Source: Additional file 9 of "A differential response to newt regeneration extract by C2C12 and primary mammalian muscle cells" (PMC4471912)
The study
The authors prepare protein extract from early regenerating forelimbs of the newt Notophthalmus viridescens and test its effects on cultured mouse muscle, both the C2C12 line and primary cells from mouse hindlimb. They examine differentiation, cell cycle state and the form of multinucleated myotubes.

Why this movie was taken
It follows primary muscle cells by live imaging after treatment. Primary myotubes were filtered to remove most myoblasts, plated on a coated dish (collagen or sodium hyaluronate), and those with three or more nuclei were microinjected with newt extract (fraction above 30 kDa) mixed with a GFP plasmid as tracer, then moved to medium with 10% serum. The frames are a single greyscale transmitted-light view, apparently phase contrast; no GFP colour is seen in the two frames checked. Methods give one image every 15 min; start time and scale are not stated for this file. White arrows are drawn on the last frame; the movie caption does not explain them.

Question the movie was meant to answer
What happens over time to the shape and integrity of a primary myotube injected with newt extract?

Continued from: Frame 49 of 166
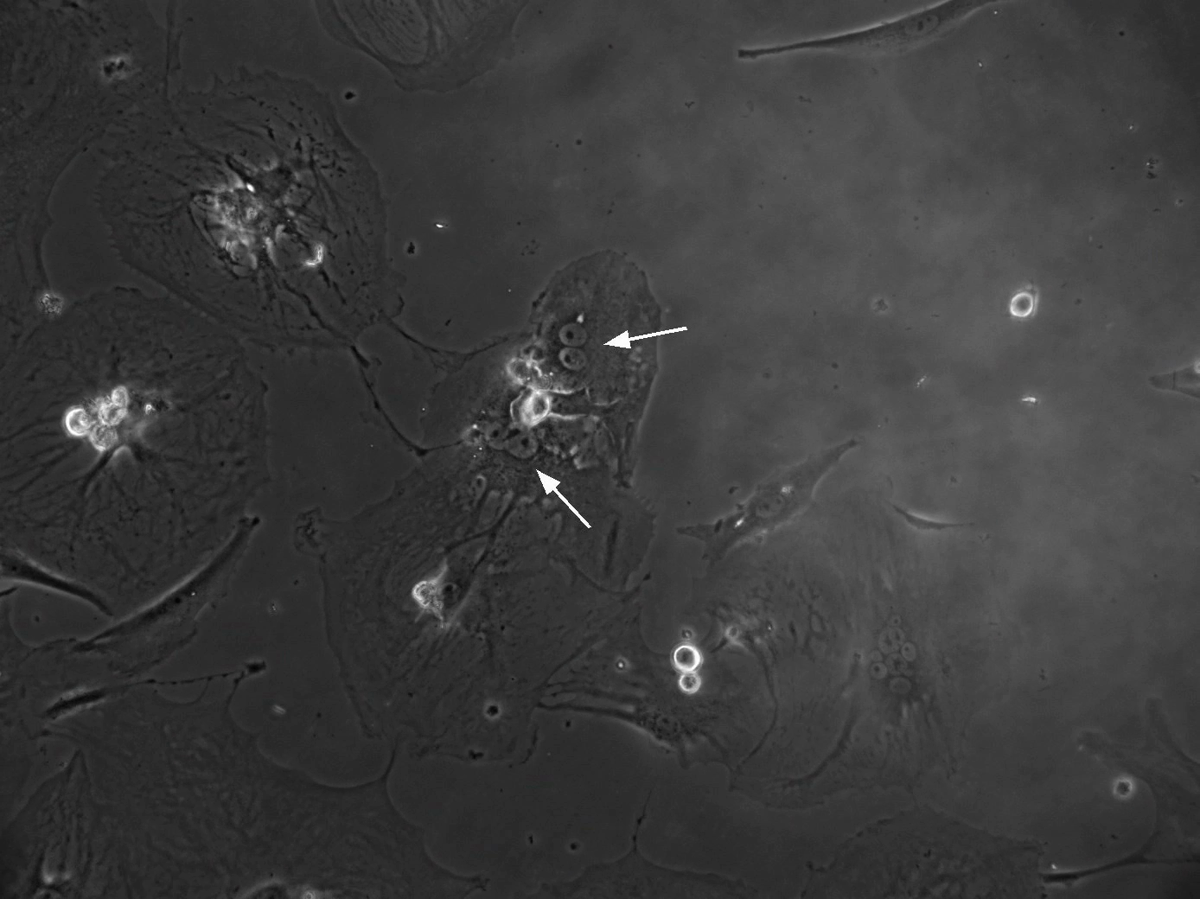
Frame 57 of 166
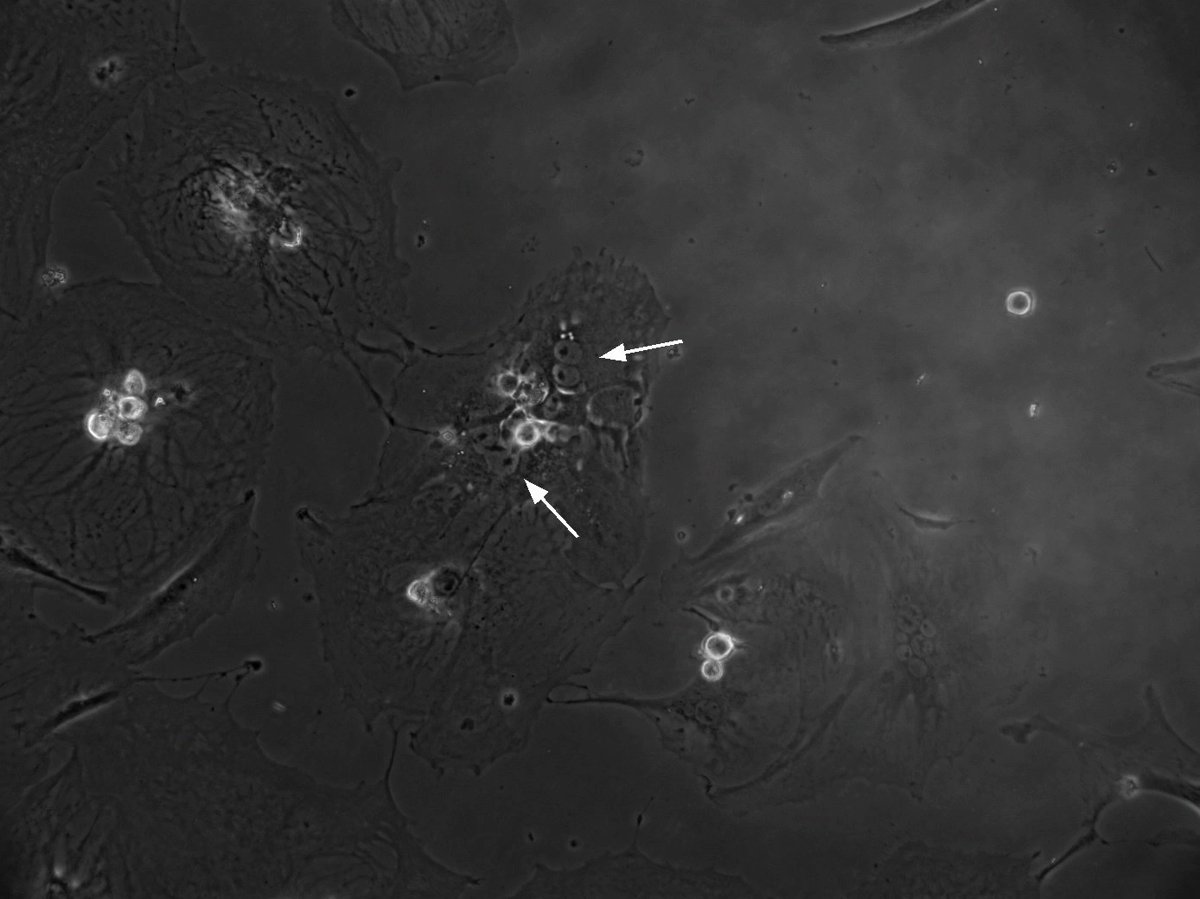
The arrowed myotube's apparent partition sharpens, but nothing opens. By frame 51 the dark band reaches the free margin and forks there; from about frame 52 a bright, curved edge borders the sheet above it and by frame 57 nearly encloses a round patch. Smooth concave edges between dark branches suggest a branched process under tension, so an overlying cell explains this edge at least as well as withdrawal of the upper lobe. From about frame 54 a small nucleus with two nucleoli shows inside the band, just below the upper pair. It resembles the profile seen against the refractile bodies around frames 33 to 36, so it was probably uncovered rather than made, and it may be that cell's nucleus.

Both arrowed nuclear groups and the bodies shift together away from the upper edge, so the nuclei are not moving farther apart. That edge holds its place but turns jagged, with short spikes and folds, suggesting protrusion and retraction between fixed adhesions. The upper nuclei keep intact outlines and nucleoli; the lower outline is harder to resolve.

In the lower neighbour, the refractile body moves partly off a round nucleus, supporting the passenger reading. The lower-right myotube's nuclei remain clustered.

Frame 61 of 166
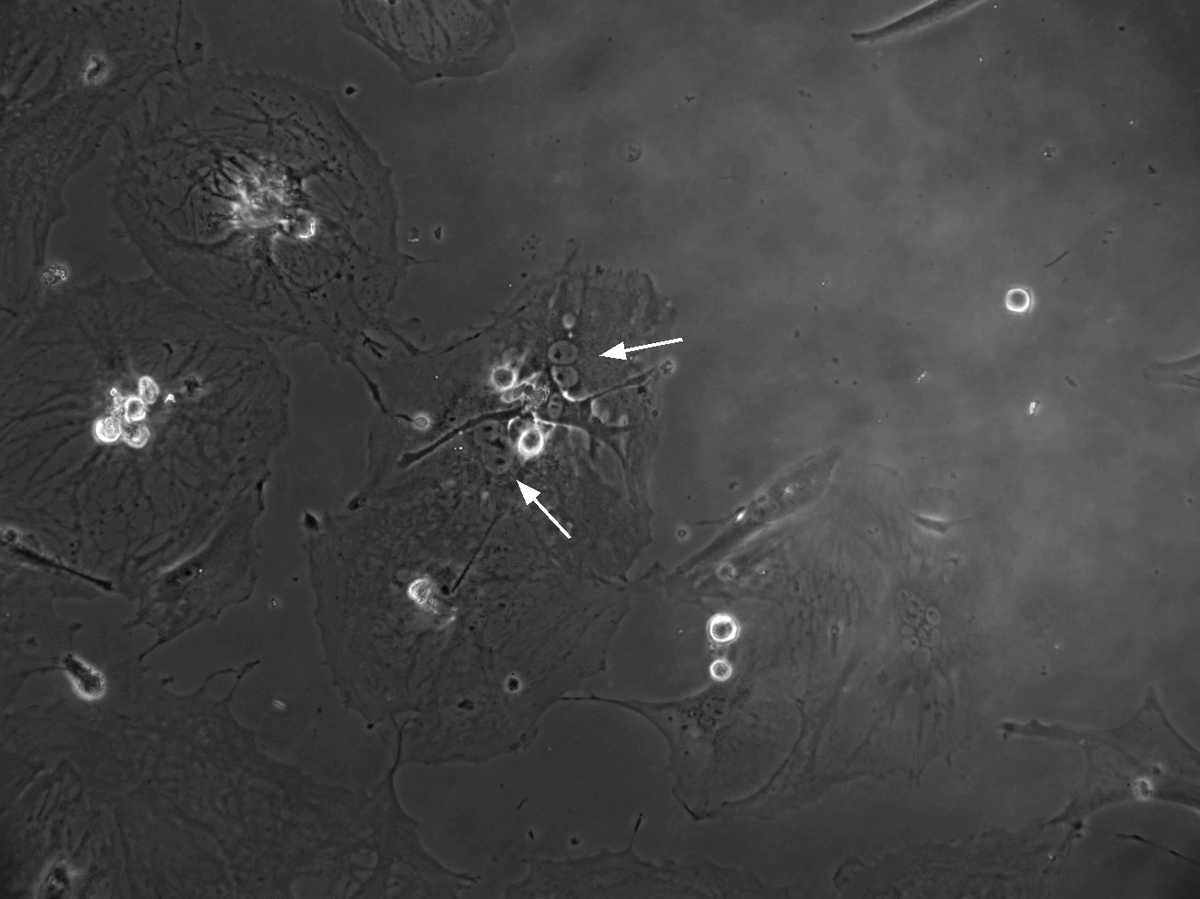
A living cell spreads arms from the refractile cluster on the arrowed myotube. Within about an hour at the assumed interval, a thick, dark arm shoots out toward the branched process by frame 59, then lengthens slowly, while another reaches the opposite free margin along the line of the earlier band, and shorter branches run between. Such tapered, high-contrast arms suggest a compact, multipolar cell extending actin- and microtubule-supported processes across a thin sheet.

It could be a previously rounded myoblast lying on top, or a fragment released from the myotube; budding is not shown. The small nucleus with two nucleoli lies within the dark material between the arms and is probably its own. This favours reading the band and curved margin as this cell's processes rather than a cleavage of the syncytium. The lower outline is clearer, with about three nucleoli; it and the upper pair remain intact, and no empty gap separates them.

At lower left, a spindle cell abruptly shortens and turns refractile in frame 61. That could be mitotic rounding, detachment or stress.

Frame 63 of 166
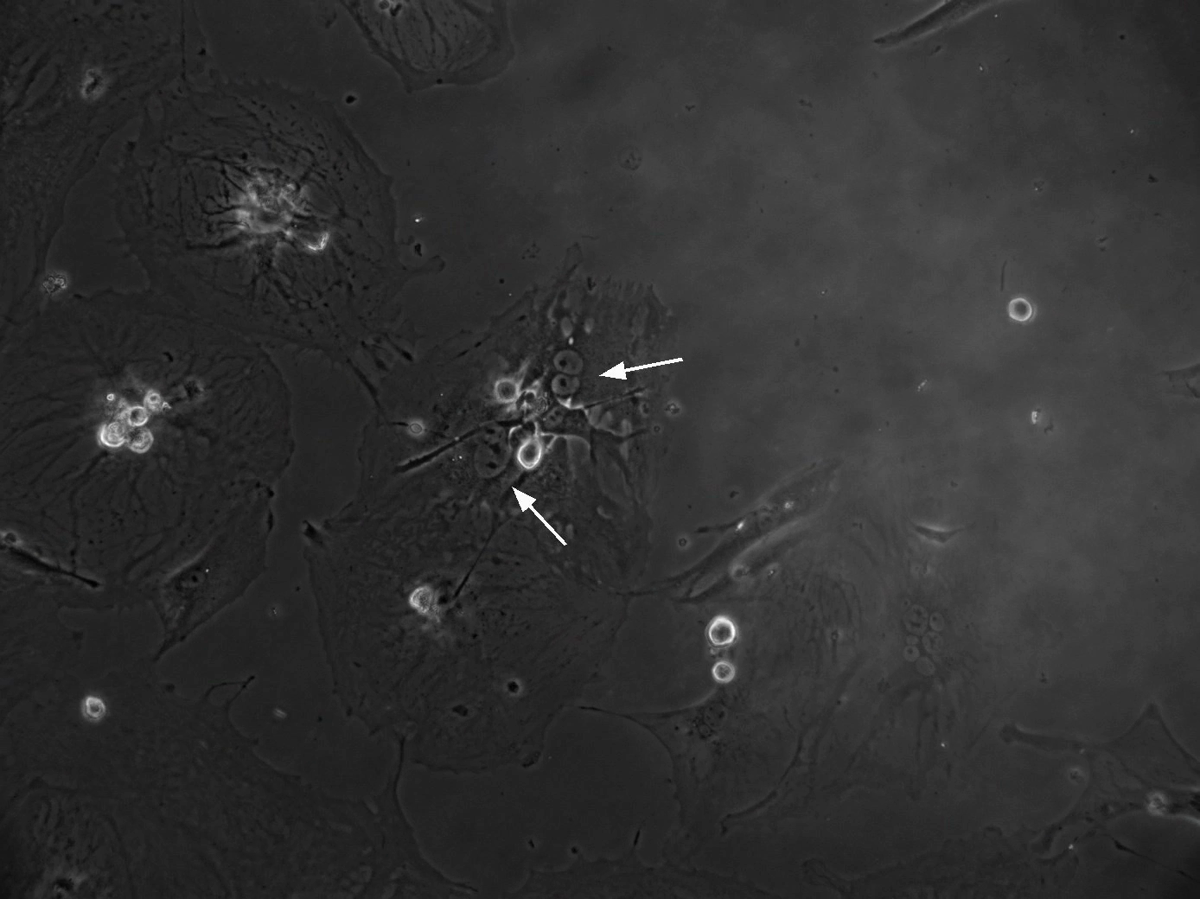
The arrowed myotube holds together while the compact cell on it keeps its grip. Its long arm toward the branched process stays extended, but the opposite arm thins and appears to draw slightly back from the free margin, so its extension has slowed or partly reversed. Such arms advance and withdraw as adhesions form and release, which suits a separate motile cell but does not establish its origin. The upper pair of nuclei keep clear outlines and nucleoli, and neither cleavage nor an empty gap appears. The upper edge stays spiked and ribbed, probably actin-rich folds between adhesions.

The shortened cell at lower left becomes a single small sphere within one interval, then shifts position by frame 63, so it is now only loosely attached. Cortical contraction and loss of adhesions explain the shape. Mitotic rounding remains possible, but no chromosome plate, furrow or daughter cells are visible; detachment or early death fits equally well.

The lower-right myotube's nuclei remain clustered.

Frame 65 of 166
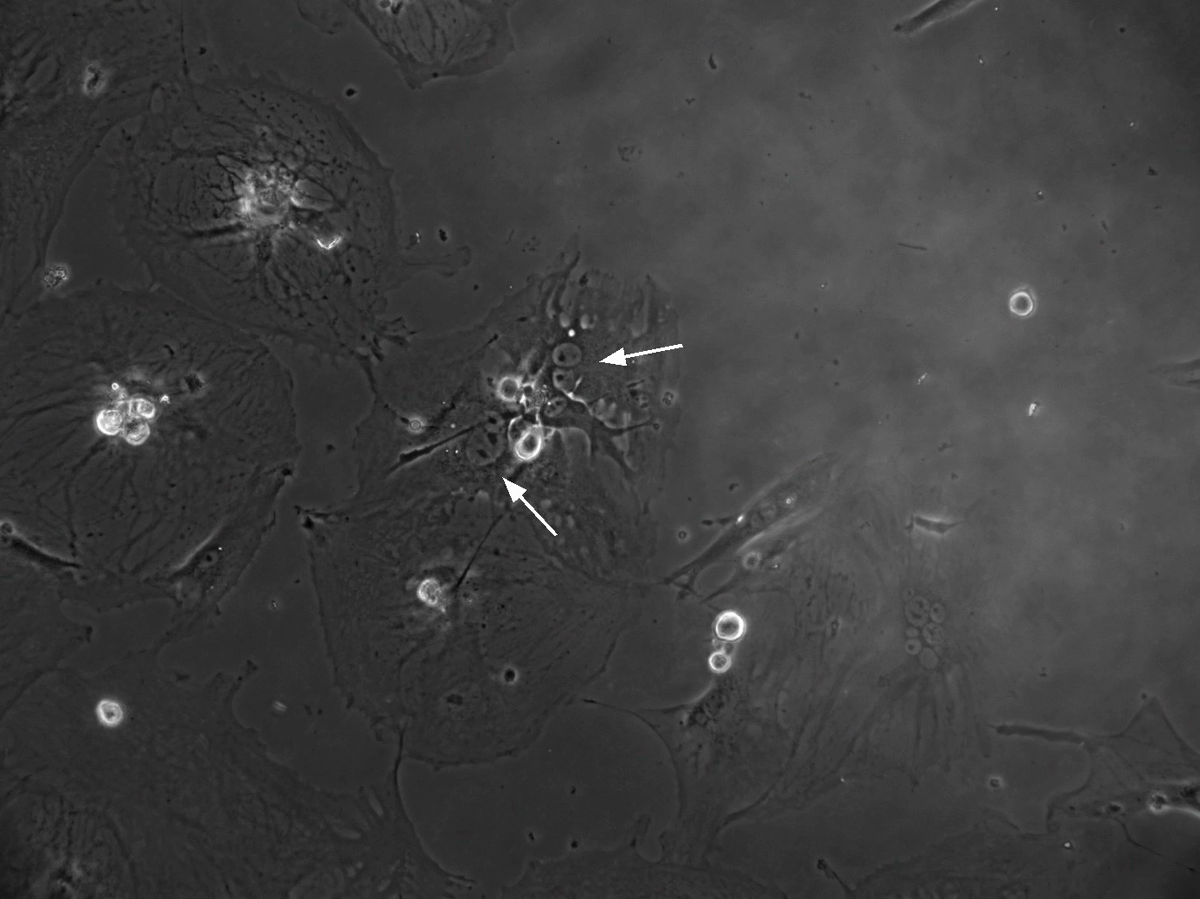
The compact cell on the arrowed myotube is redistributing its protrusions rather than withdrawing. A dark web spreads from its core toward the free margin and ends in branches there, while the arm toward the branched process holds. My reading that its reach toward this margin had slowed or partly reversed was therefore premature. Actin growth at some tips and contraction at others would explain this, though sharper contrast exaggerates the web. The myotube beneath shows no cleavage, and the small two-nucleolus nucleus stays within the web just below the upper pair. The lower outline has rounded up into a single large body with about three nucleoli, which favours one lobed nucleus over several.

A flat cell at the edge of the left-hand broad cell loses its pointed tail within one interval. A dark remnant lies near its tip in frame 64, and by frame 65 the end is blunt, as expected when rear adhesions give way to actomyosin tension. Nearby, the lower-left cell's thin, curved process is replaced by a broader lamella.

The rounded lower-left cell remains a single sphere, with no division.

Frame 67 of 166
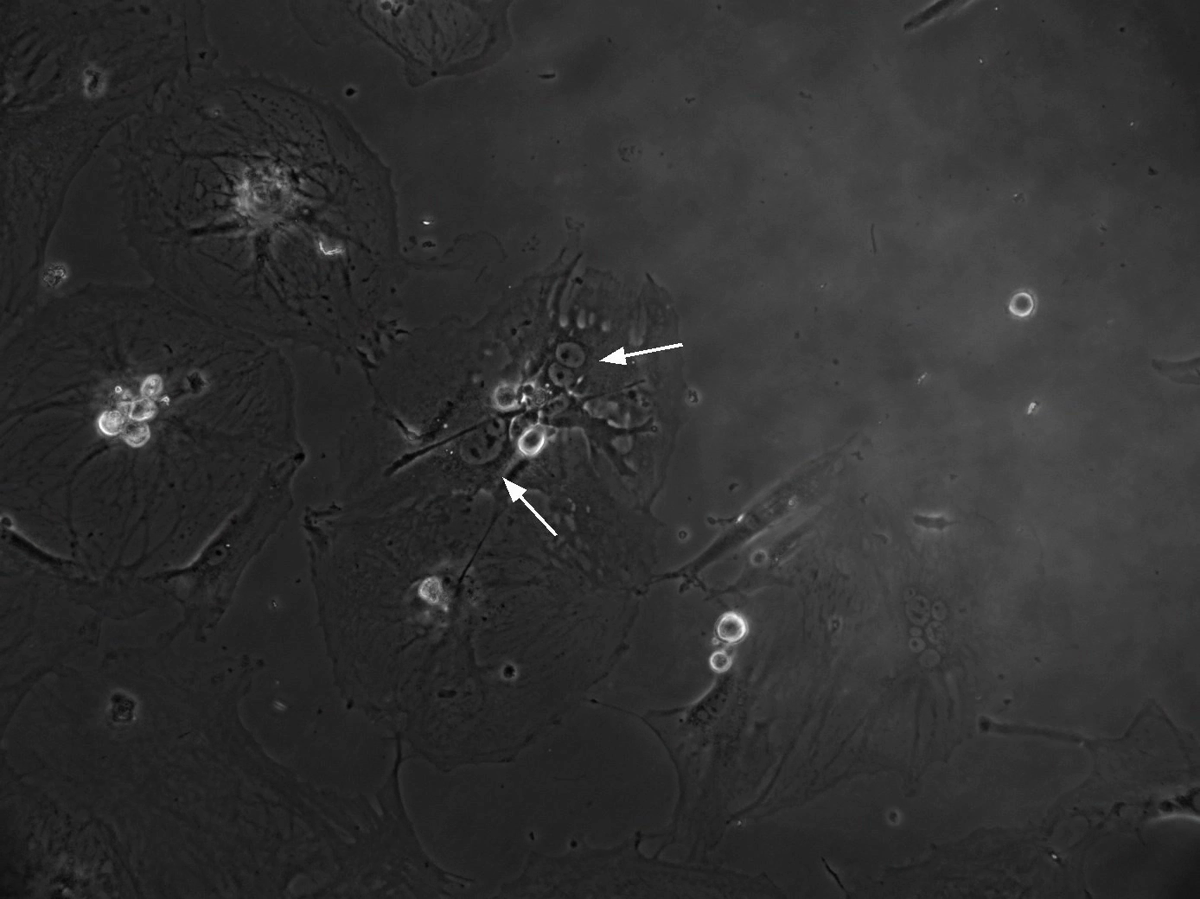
The rounded lower-left cell probably dies. Between frames 65 and 66 its bright, refractile sphere becomes a dark, rough, granular body, and it stays that way in frame 67. Nearby bodies remain bright and sharp, so this is not a focus change. An intact rounded cell is bright because it is thick and full of protein; abrupt loss of that contrast suggests the plasma membrane failed and cytoplasm leaked out, leaving a collapsed nuclear and cytoskeletal remnant. No daughter cells appear, so the mitotic rounding I left open now looks unlikely. The cause is unknown, and nothing identifies this cell as injected.

The arrowed myotube shows no such failure. Its upper pair of nuclei and a large lower nucleus with several nucleoli keep clear outlines, and no gap opens between them. The compact cell on it holds its long arm while its web toward the free margin rearranges into more separate branches, continuing the redistribution of protrusions.

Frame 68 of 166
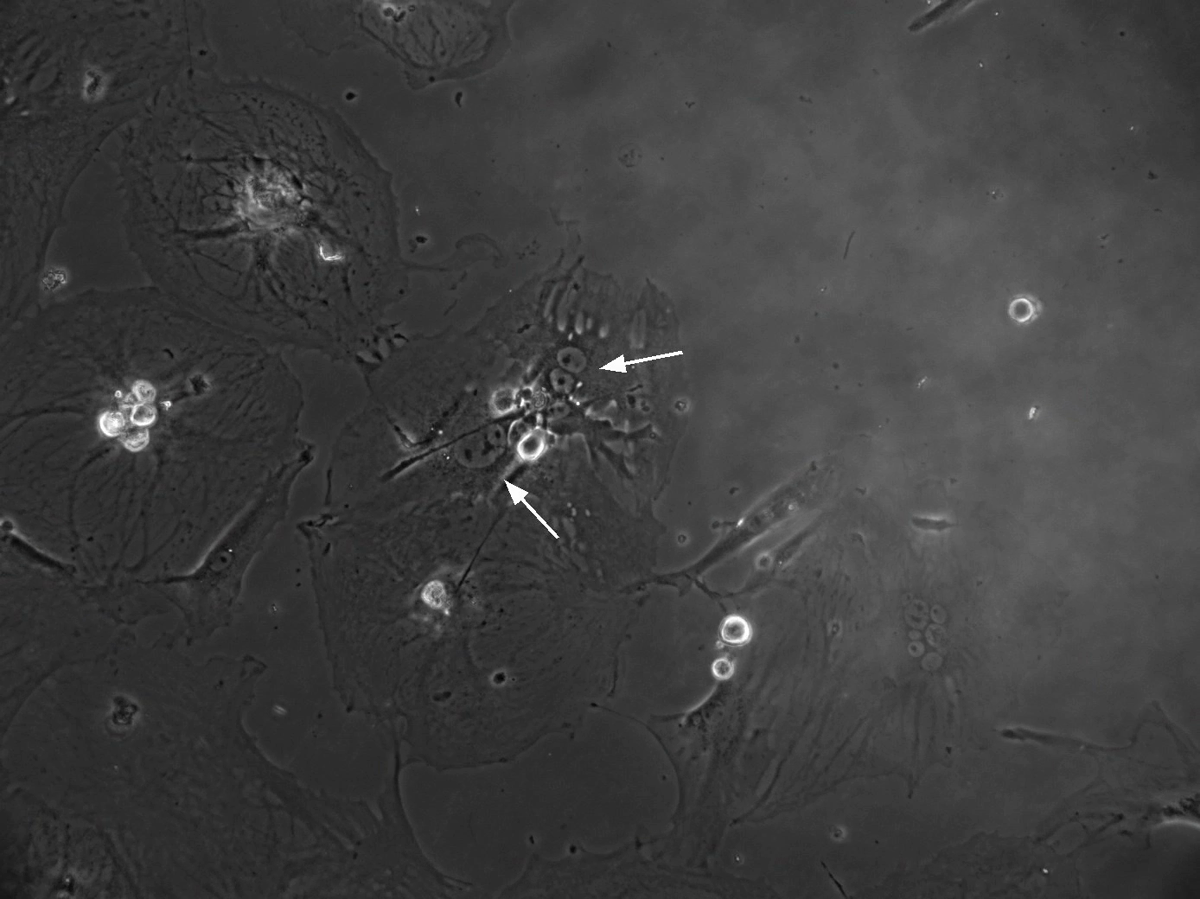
A spindle cell, probably a leftover myoblast or fibroblast, is crawling toward the arrowed myotube and its lower neighbour. Within one interval its long rear point pulls in to a blunt end on the far side, while its front process stays against the neighbour's margin and one prong of its fork lengthens toward the nearby refractile sphere. Rear adhesions probably gave way to actomyosin tension while actin growth continued at the front. The contact does not show fusion, and such contacts have already proved reversible here.

The isolated round cell in the open area gains an uneven fringe on one side, probably a bleb, in which cortical pressure pushes out weakly anchored membrane. Whether it is dying or only unattached cannot be told.

The arrowed myotube stays intact: its upper nuclei keep clear outlines and nucleoli, and no cleft opens. The compact cell on it keeps its long arm. Overall contrast rises again, so slightly sharper folds there need not be new structure.

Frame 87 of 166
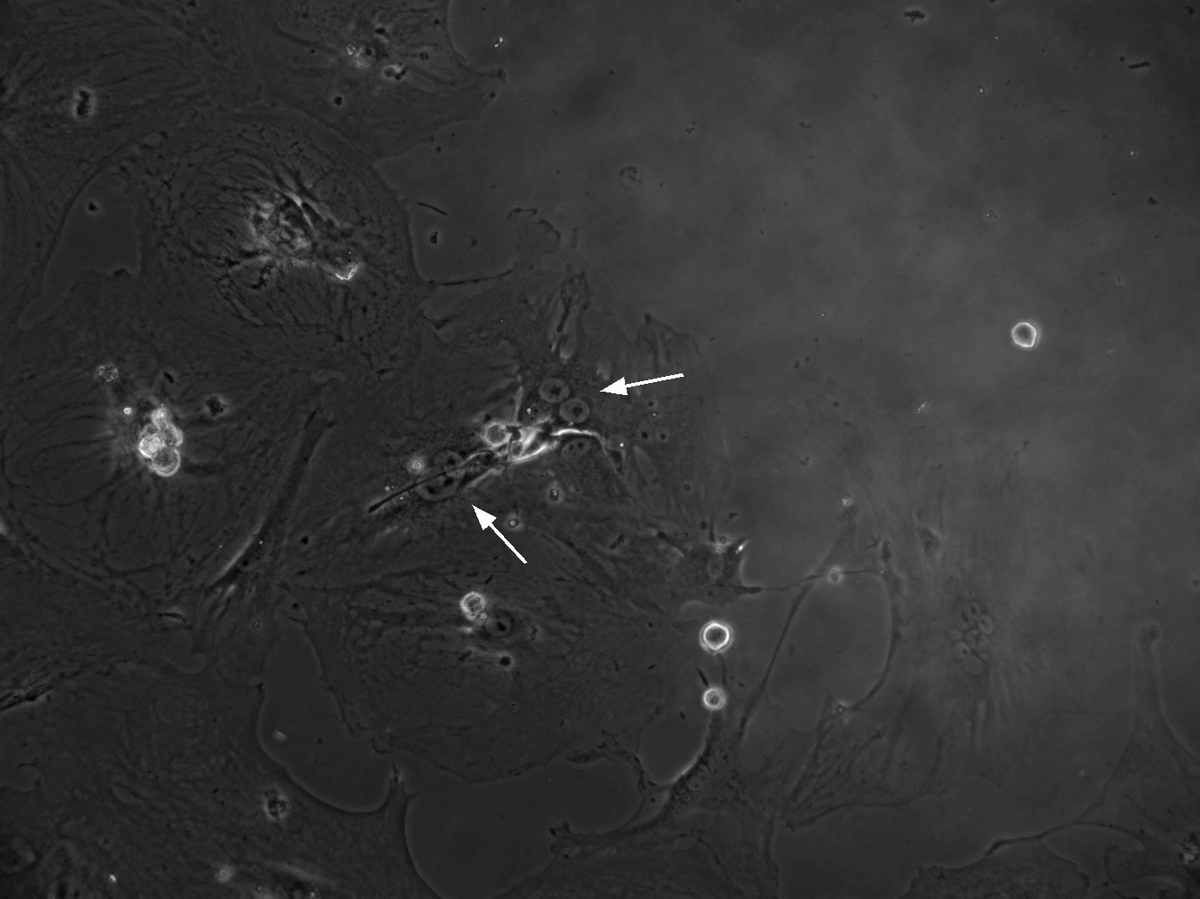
The arrowed myotube's nuclear groups move modestly farther apart over almost five hours at the assumed interval, yet no cleft opens. The lower outline, still with about three nucleoli, shifts away along the long arm, while the upper pair keeps clear outlines. The compact cell stretches along this same axis: its largest bright sphere flattens or merges into a slender body, and its branches toward the free margin simplify. That suggests spreading and polarising, perhaps along tension in the sheet. From about frame 80 a bright edge runs from this body toward the free margin, with the upper pair on one side and the small two-nucleolus nucleus on the other, so that nucleus already appears to lie in a separate territory. The compact cell still hides the strip between the arrowed groups, so a cytoplasmic bridge cannot be confirmed.

Broad cells nearly close the gaps on the myotube's left, obscuring its boundary there. The crawling spindle cell draws in and spreads against the lower neighbour. Meanwhile, by about frame 77, a hole opens beside the lower-right myotube, bordered by concave edges and thin strands; actomyosin probably pulls its lamella inward as adhesions fail. Its nuclei remain clustered, though less distinct, so this is retraction rather than demonstrated fragmentation.

